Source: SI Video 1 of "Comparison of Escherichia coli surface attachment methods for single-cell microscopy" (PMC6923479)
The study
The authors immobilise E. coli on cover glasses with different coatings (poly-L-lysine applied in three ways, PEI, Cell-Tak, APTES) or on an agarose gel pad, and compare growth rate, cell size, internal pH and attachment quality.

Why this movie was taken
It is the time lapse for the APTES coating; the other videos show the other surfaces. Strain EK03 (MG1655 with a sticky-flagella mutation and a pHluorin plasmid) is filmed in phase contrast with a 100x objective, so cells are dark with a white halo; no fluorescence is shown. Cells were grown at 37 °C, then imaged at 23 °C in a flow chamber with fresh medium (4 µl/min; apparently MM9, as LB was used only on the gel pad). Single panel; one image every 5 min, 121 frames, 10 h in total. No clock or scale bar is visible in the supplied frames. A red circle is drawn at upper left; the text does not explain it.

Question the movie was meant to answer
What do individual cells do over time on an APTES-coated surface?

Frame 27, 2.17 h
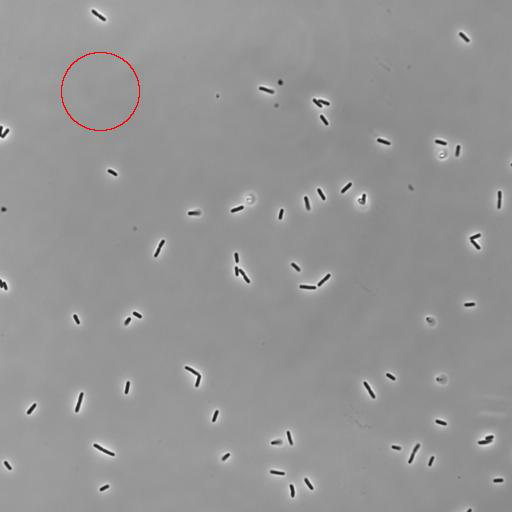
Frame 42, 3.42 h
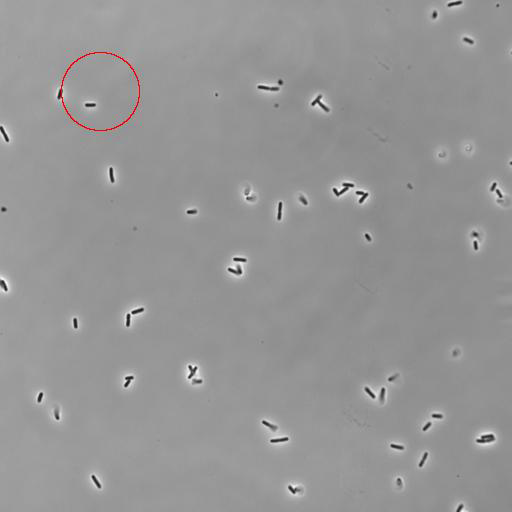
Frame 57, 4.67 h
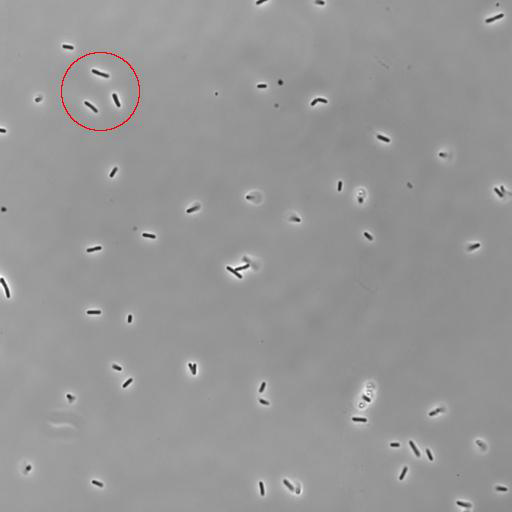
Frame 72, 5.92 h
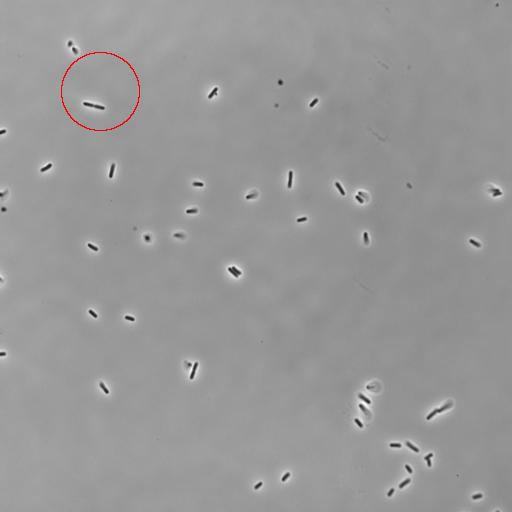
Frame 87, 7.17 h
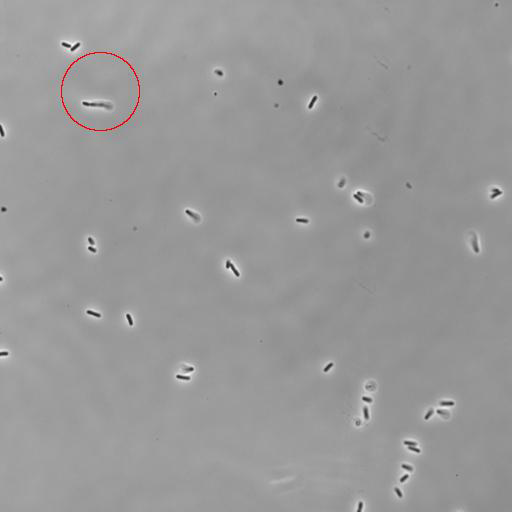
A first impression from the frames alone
One attachment site acts as a repeating 'mother' site: the cell grows, loses about half its length and regrows, with the same end apparently held throughout. Frames: a rod keeps almost the same spot for over 5 h. It is shorter by 2.83 h, lengthens to 5.08 h, is short again by 5.42 h, lengthens again to 7.17 h and is gone by 7.42 h. In its longer, tilted phases the sharp, flat end is on the left and the blurred, lifted end on the right. Known: division makes the free end of the retained cell a new pole. Inference: if one lineage occupies the site, the anchored old pole is inherited through at least two divisions, the other daughter is shed, and the two drops about 2.5 h apart give an interdivision time. The notes infer single-daughter retention from isolated halvings, but not the repeated cycle or the constant held end. Other work under flow reports stronger old-pole adhesion; repeated same-pole retention on a chemically coated surface would give this material a specific mechanism.

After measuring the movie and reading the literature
One anchored bacterium sheds daughters, keeps same end
A bacterium held to the glass by one end grew and divided twice in five and a half hours, each time losing the loose half and keeping the anchored half, as expected from a lasting anchor at one tip and from known old-pole adhesion.

What could not be tested comes first: pole age at landing is unknown, there is no pole label, and flow was not reversed within a movie. Whether old poles hold better on this coating is therefore untested.

What is seen is clear. A rod left of the central cluster settles between frames 20 and 21 and is present in all 67 frames to frame 87. Its left end stays dark and sharp; its right end is paler, as for a cell held by one tip with the other end lifted. It grows to about 15 px, halves in one frame (ratio 0.52), regrows to 17 px, halves again 160 min later (0.54), regrows to about 15 px and is lost at frame 88. The held end and the angle barely change across either halving. Replacement by other cells would have to reproduce position, angle and birth size twice with no empty frame.

The cycle is not unique and not specific to APTES. I accept ten clean two-division traces in four movies (APTES and three PLL preparations), all keeping the same end; the automated search gives 14 of 16, and the two contrary traces have lost pole identity or a missed division. PEI and Cell-Tak gave no repeated trace. In tilted cells the sharp end stays in 75 of 77 single-survivor halvings, or 79 of 85 with looser linking. In this movie such sites are rare: of 119 anchor tracks lasting an hour or more, six reach five hours and two of those are debris specks.

The interpretation is partly supported. After the first division the held end must be the older pole, because the lost side carried the septum. That demonstrates old-pole inheritance at the second division only. A surviving anchor will always keep the same pole, so repetition does not show stickier old poles. Flow is another confound: sharp ends lie mostly left in the main movie and mostly right in SI Video 3. Flat cells show no clear preference.

The paper states that daughters often detach in flow and that APTES attachment is weak, but describes whole-body attachment and plots no such cycle in Figures 1-4 or the supplement passages and figures examined. Stronger old-pole adhesion in E. coli was shown by laser ablation, and one-pole attachment of dividing cells under flow later. What remains is a natural example on coated glass. That long-stayers are enriched in old-pole cells, which might bias two-generation data, is inference and unmeasured.

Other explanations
1. Site emptied and refilled: about 0.03. Against: no empty frame in 67, end within 1 px and same angle at both drops, birth-sized lengths.
2. Old pole intrinsically more adhesive, beyond persistence of one anchor: about 0.4 as a contributor; untested here. For: published asymmetry. Against as a necessary cause: geometry suffices.
3. Flow sets which end holds: about 0.4 as a contributor to orientation. For: near-horizontal tilted objects have the left end sharp in 486 of 600 in the main movie but the right end sharp in 928 of 1019 in SI Video 3; traces show held ends left and right respectively. Opposite flow is inferred, not stated. Against as sole cause: mixed orientation in SI Video 2 (1026 of 3135 left) and SI Video 4 (644 of 1892 left). These are object-frames, not independent cells.
4. Tilt foreshortening mistaken for division: below 0.02; the drop is one frame and the survivor is sharp, birth-sized and regrows.
5. Mechanism specific to APTES: below 0.05; the same cycle occurs on PLL.

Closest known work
Nearest: PMC5856753 (Duvernoy 2018, opened): E. coli and P. aeruginosa adhere more strongly at the old pole; one daughter was laser-ablated after each division to follow the pole over generations. Same: anchored older pole through repeated divisions. Differs: natural shedding here, APTES/PLL coating; their alternating-side ablation tests pole preference, this movie does not.
PMC11263347 (Hubert 2024, opened): under flow the old pole of dividing E. coli moves about half as much as the new; dividers are attached by one pole and detach continuously. Differs: PDMS-coated glass, population statistics, no fixed-site trace.
PMC6923479 (source, opened): daughters often detach in flow; no pole or lineage.
PMC6792439 (search result only): maternal old-pole lineages, ageing rather than adhesion.
Left as new: only the natural fixed-site example on these coatings.

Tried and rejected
Against or weakening the reading:
- Two traces labelled new-pole: main 10->31, with an 86-deg turn that loses pole identity and two bodies after the drop; SI Video 3 79->123, 220 min with a missed intermediate division. Set aside as unreliable, not counted as support.
- Same-end traces also set aside: SI Video 2 24->46 and 114->141 and SI Video 4 100->140 (neighbours or clusters), SI Video 3 48->78 (58-deg turn).
- Earlier strict searches gave 9 of 9 same-end, but strict linking excludes turning cells; the looser 14 of 16 replaces it.
- Sharp-end exceptions: 2 of 77 strict, 6 of 85 loose, including main frame 8 at (156,270).
- Flat (untilted) halvings do not clearly favour one side: left kept in 7 of 11 main, 3 of 12 SI Video 3.
- 'Sharp end kept' is partly expected, since a lifted half is harder to retain or detect; the low-threshold rerun reduces but does not remove this.
Errors corrected: misplaced first crop, wrong speck coordinates, neighbour filter counting the cell itself. A check returned nothing and was rerun.

